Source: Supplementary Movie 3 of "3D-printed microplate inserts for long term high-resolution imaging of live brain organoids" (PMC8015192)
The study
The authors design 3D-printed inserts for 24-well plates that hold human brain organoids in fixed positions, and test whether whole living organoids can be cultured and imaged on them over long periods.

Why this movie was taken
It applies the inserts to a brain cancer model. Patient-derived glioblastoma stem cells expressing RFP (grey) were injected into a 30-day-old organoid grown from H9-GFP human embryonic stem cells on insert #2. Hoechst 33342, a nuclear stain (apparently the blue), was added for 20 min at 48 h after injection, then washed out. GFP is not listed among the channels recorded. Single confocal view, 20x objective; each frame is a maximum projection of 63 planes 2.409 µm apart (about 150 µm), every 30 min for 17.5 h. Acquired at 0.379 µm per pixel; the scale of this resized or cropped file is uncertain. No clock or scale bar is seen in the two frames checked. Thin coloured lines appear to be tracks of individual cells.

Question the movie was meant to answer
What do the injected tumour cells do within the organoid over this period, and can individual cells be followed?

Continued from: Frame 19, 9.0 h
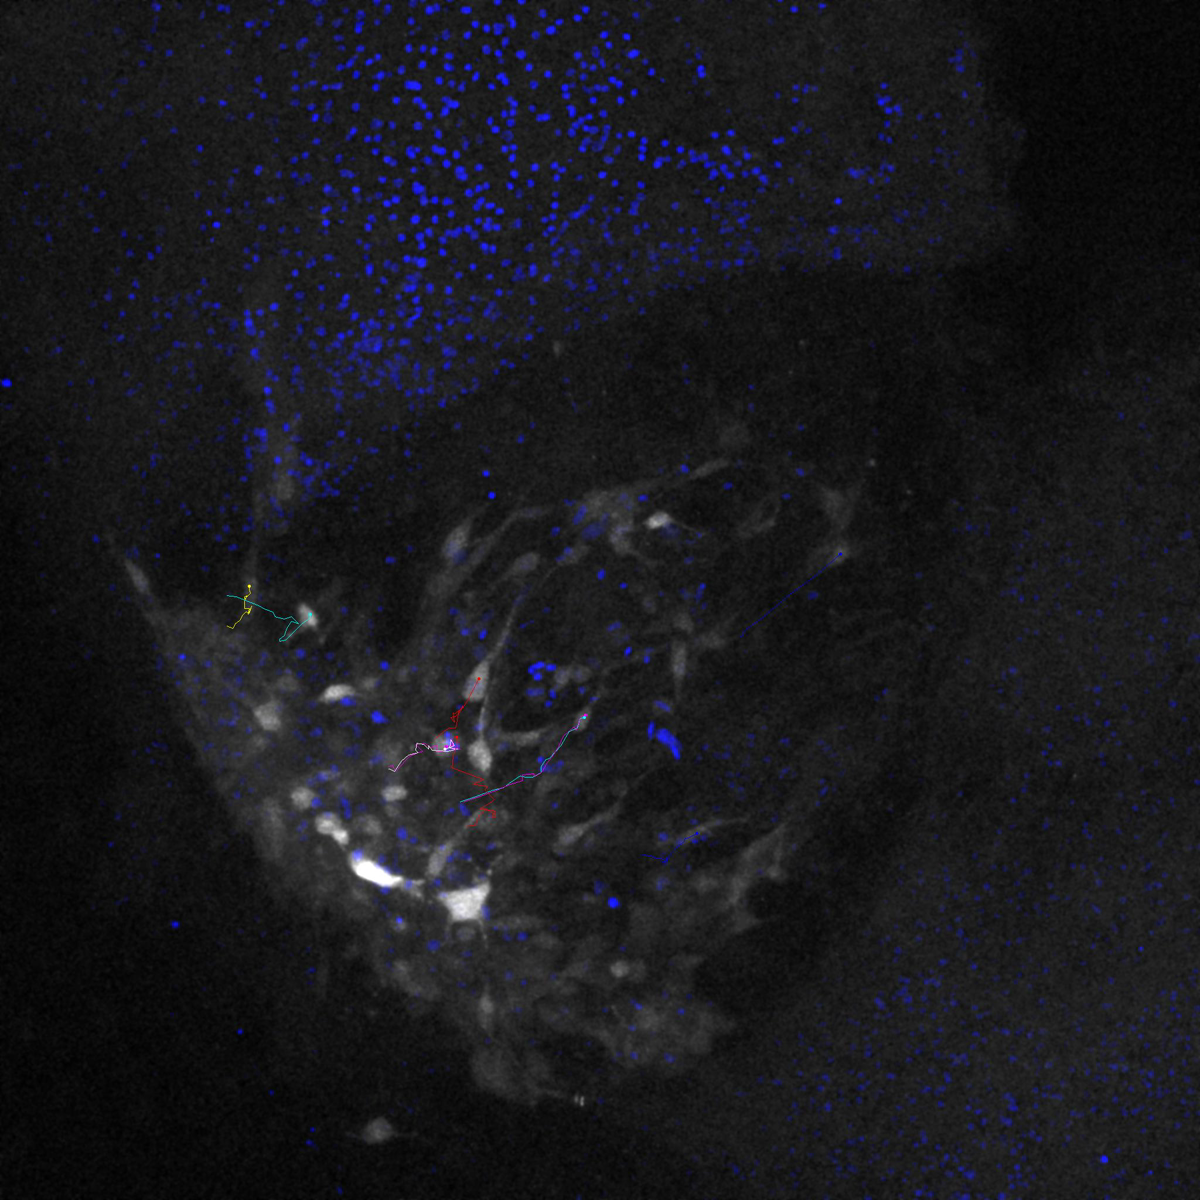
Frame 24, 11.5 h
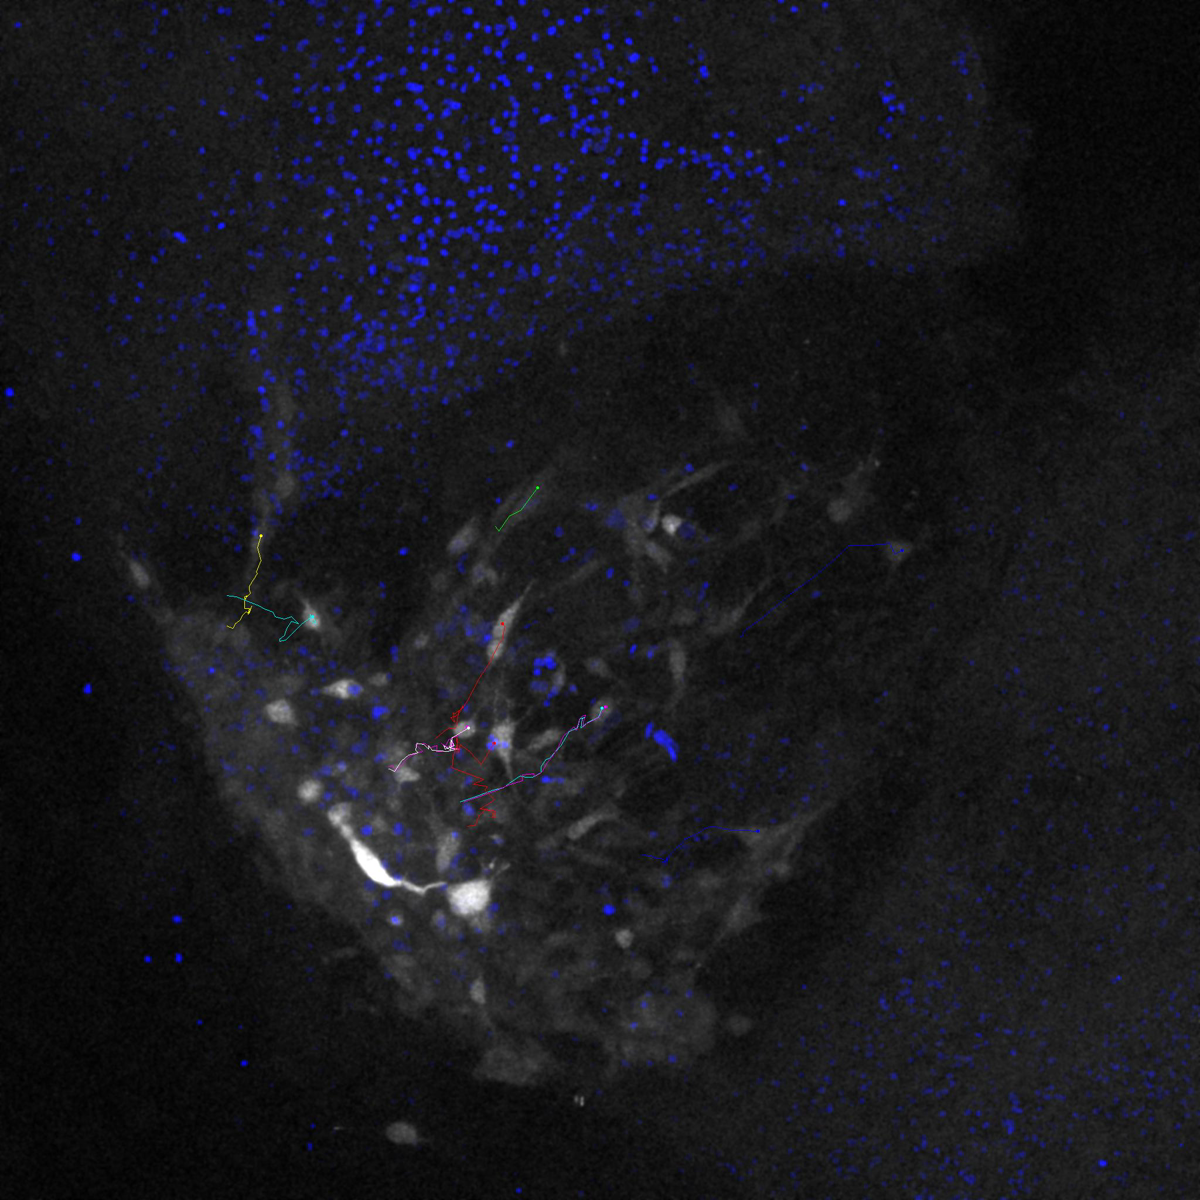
Soma translocation dominates here: the tracked spindle cell pulls its body into the long process built earlier. The soma advances most before 10.5 h while the tip stays nearly fixed, so the process shortens from behind, as expected if the front grips and the rear contracts. The cell beside it does the reverse, shortening its long process and becoming stubby and multipolar, so a shared cue did not keep the pair aligned.

A fainter tracked cell moves along the strand bridging to the host lobe, mainly after 10.0 h, and another, tracked from 9.5 h, advances along the graft flank facing the nucleus-poor gap. Both look directed, perhaps guided by matrix or other cells. The cell that ran to the far edge passes the outlying cell by 10.5 h and then pauses. The outlying cell rounds from 10.5 to 11.5 h, but no daughters can be resolved, so mitotic rounding and brief detachment both remain possible.

The brightest cell extends its process back to its bright neighbour by 11.5 h, and that neighbour rounds up without dividing. Contact is plausible, but the projection cannot prove it. The Hoechst-speckled object separates from the small tumour cell by 10.5 h and ends beside the multipolar cell.

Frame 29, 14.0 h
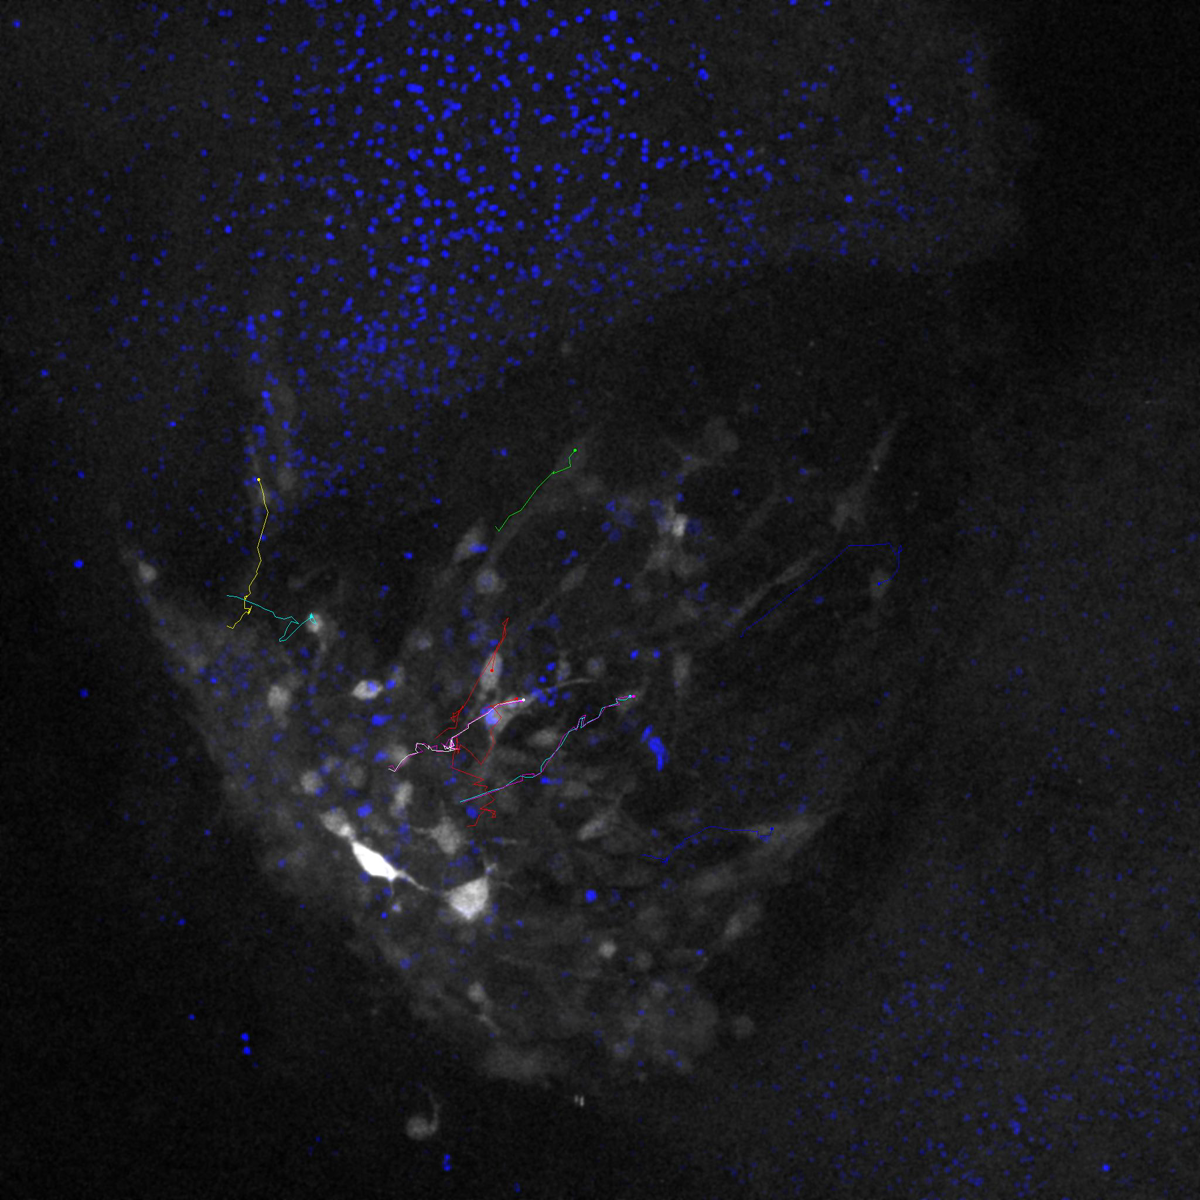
The tracked spindle cell reverses, so soma translocation did not commit it to leaving. It loses most of its leading process by 12.0 h, stays oval through 12.5 h while a thin process appears on its margin side, then slides back that way, mainly after 13.0 h, beyond any drift. Probably its front adhesions failed and polarity flipped, though tension in the trailing process could also pull it back.

Other cells stay directed: one keeps climbing the strand toward the host lobe, and another continues along the flank facing the gap, more slowly after 12.0 h. The cell that ran past the far edge instead turns and moves back alongside the graft from 12.5 h. The outlying cell re-spreads with several arms, and by 13.0 h a spindle-shaped body lies along its outward arm; division or separation of overlapping cells could explain this.

The small cell beside the multipolar one moves onto it from 12.5 h; by 14.0 h a long process points inward there, but overlap leaves its owner uncertain. A Hoechst-positive tumour cell nearer the margin rounds from 12.0 to 13.0 h, then stretches again as one cell, which fits re-spreading better than division. The brightest cell's process thins and a gap opens before its neighbour from 13.5 h.

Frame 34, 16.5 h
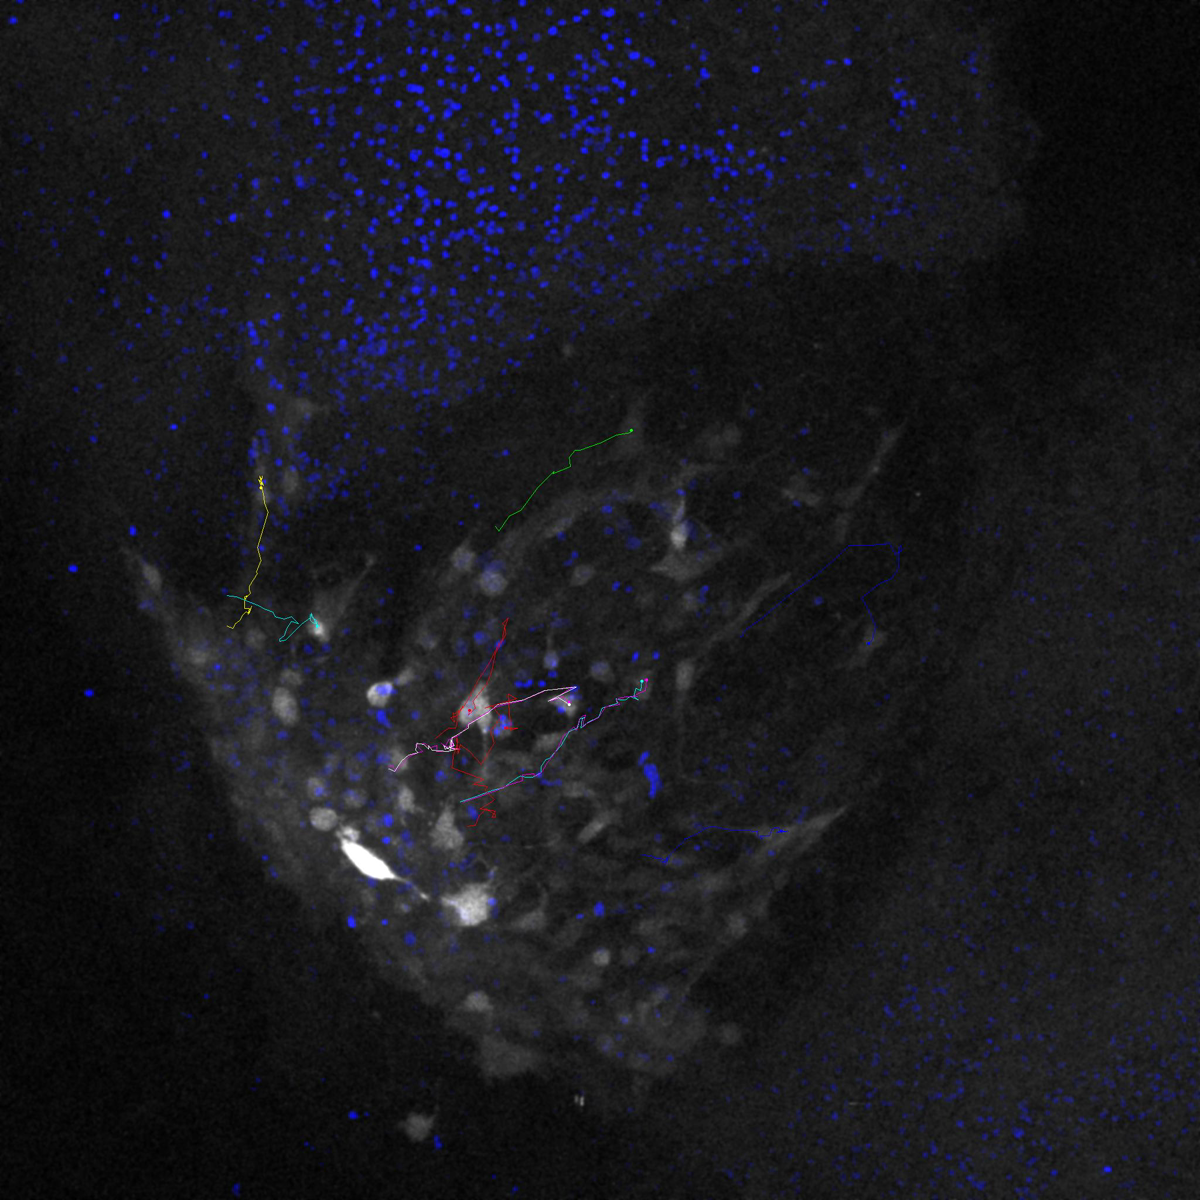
The tumour cell that had moved onto the multipolar cell now breaks away inward, in one quick step. Its soma emerges along the long inward process, mainly between 14.5 and 15.0 h, leaving the multipolar cell behind, so the process seen at 14.0 h probably belonged to it. From 15.5 h it compacts, drifts back slightly and overlaps Hoechst signal, so the step ends in a pause, probably as actomyosin pulling spends itself and a new front has yet to form. The Hoechst-speckled object also reappears apart from the multipolar cell at 15.0 h.

The tracked spindle cell continues back toward the margin until about 15.0 h, having retraced most of its outward path, then stalls, rounded, against the multipolar cell; contact may help to hold it there.

The cell on the strand to the host lobe also stalls, without visibly entering the lobe. The one on the flank facing the gap moves most from 14.5 to 15.5 h, then slows. Near the host lobe, the tracked cell's soma stays put while a fan-like process spreads toward the gap by 16.5 h, perhaps from an overlapping dim cell. The Hoechst-positive cell nearer the margin elongates, then rounds again by 16.5 h, still one cell, so division remains unproven.

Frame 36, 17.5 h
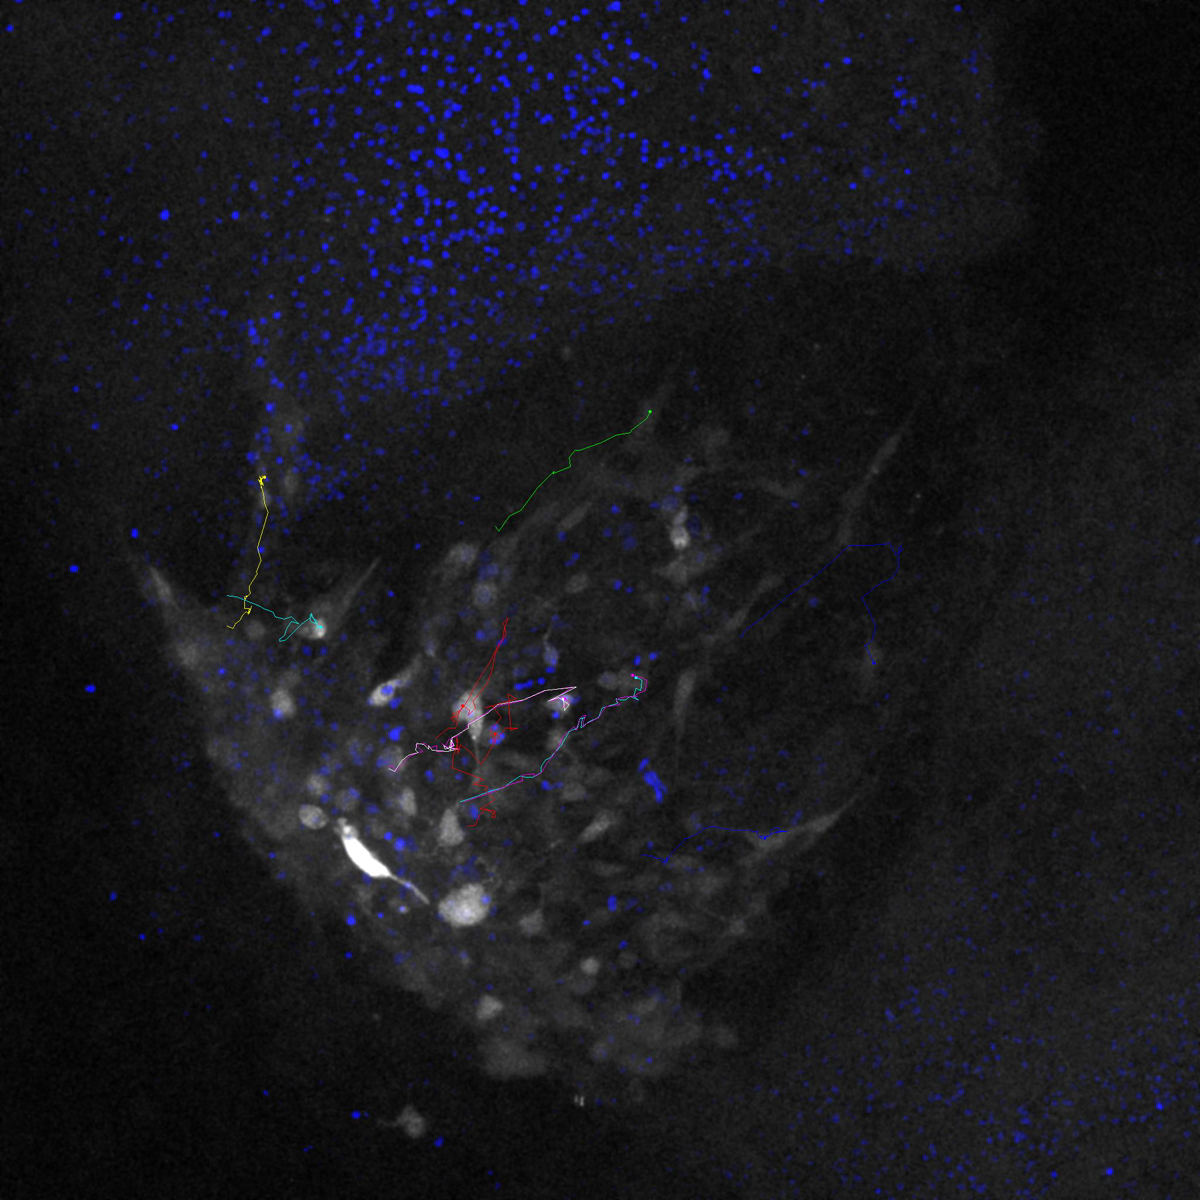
The brightest cell's apparent contact with its neighbour proves brief. A gap separates them at 16.5 h, the brightest cell's thin process reaches the neighbour at 17.0 h, and by 17.5 h the gap is back, mainly because the process tip has withdrawn; the neighbour's facing edge lies about where it did at 16.5 h, although its outline is now smooth and round. This looks like probing followed by adhesion loss or retraction, not a lasting junction. The neighbour's rounding could reflect cortical tension or early mitosis, and the recording ends here.

Near the host lobe, a long, straight process crosses into the nucleus-poor gap at 17.0 h and is already shorter at 17.5 h, from the tracked cell or a dim one overlapping it. The Hoechst-positive cell nearer the margin re-extends from 16.5 to 17.0 h, still as one cell, which favours repeated re-spreading over division. The cell on the flank facing the gap keeps advancing, while the recently detached cell and the one on the strand to the host lobe stay paused.

Over 17.5 h, then, tracked graft cells migrate individually and intermittently, with frequent reversals and no proven division or entry into the dense host lobe. Several can be followed singly, though overlap makes some tracks unreliable.

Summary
Patient-derived glioblastoma cells moved through the graft singly and in bursts, through partly separable steps: extending a process, holding it, then moving the soma along it. By 2.0 h a mid-graft cell had lengthened a process ahead of its body, and by 4.0 h its soma had caught up. Polarity stayed reversible: cells withdrew processes around 5.0 h and rebuilt them by 6.5 h. One faint cell ran about three body lengths toward the far edge between 7.0 and 9.0 h, passed an outlying cell, paused, then turned back alongside the graft from 12.5 h. The tracked spindle cell moved away from the crowded margin mainly from 8.0 to 10.5 h, then lost most of its leading process and retraced most of its path, stalling at about 15.0 h. A fainter cell climbed the strand toward the host lobe between 9.0 and 14.0 h, then paused, while another kept advancing along the flank facing the nucleus-poor gap until 17.5 h. The brightest cell reshaped but hardly travelled. Front adhesion and actomyosin contraction probably drive these cycles; neither was labelled here. To-and-fro migration of glioma stem cells is also known from brain slices (PMC6503361).

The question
The movie answers it partly. Many injected cells persist, change shape and migrate individually, often inward, with pauses and reversals; comparing 0.0, 9.0, 14.0 and 17.5 h shows this beyond the small shared drift. Several can be followed for hours, best seen in the spindle cell, the strand cell and the far-edge runner. Other tracks are unreliable where cells are faint, overlap in projection or cross Hoechst-positive bodies. Invasion of host tissue is not established: the strand cell reaches Hoechst-positive nuclei at the lobe's edge, but its depth among them is unknown, and GFP was not recorded. No division is proven, although the outlying cell's rounding at 10.5–11.5 h is unresolved. The tracked cells may not represent the graft.

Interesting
First, tumour cells may reuse routes. A tracked point follows a process toward the outlying cell up to 3.0 h, a faint spindle-shaped body takes nearly the same line at about 5.5–7.5 h, and the far-edge runner follows it at 7.0–9.0 h. The process or matrix may act as a rail; in brain slices glioma stem cells follow axon bundles (PMC6503361). Confidence is moderate that the line is reused, low on why; sparse two-colour labelling with matrix staining, then cutting the process, would test it.

Second, Hoechst-positive bodies redistribute rather than increase overall. Detected bodies across the graft number about 98 at 0.0 h and 88 at 9.0 h, but they rise in the crowded half (39 to 57, then 64 at 17.5 h) and fall in the far interior (47 to 21, then 14), while host-lobe signal fades by about a quarter. Dye exchange, uptake by tumour nuclei, or moving dead or host cells could explain this; one Hoechst-speckled object visits several tumour cells in turn. I am fairly sure of the shift, unsure of its cause; recording GFP with a caspase reporter, plus an unstained control, would separate these.

Third, an isolated cell outside the crowded margin is round at 0.0 h, has thin processes at 9.0 h and a curved one at 14.0 h. It probably remains alive and finds something to grip. Confidence is moderate; a viability dye and three-dimensional imaging of its substrate would test this.

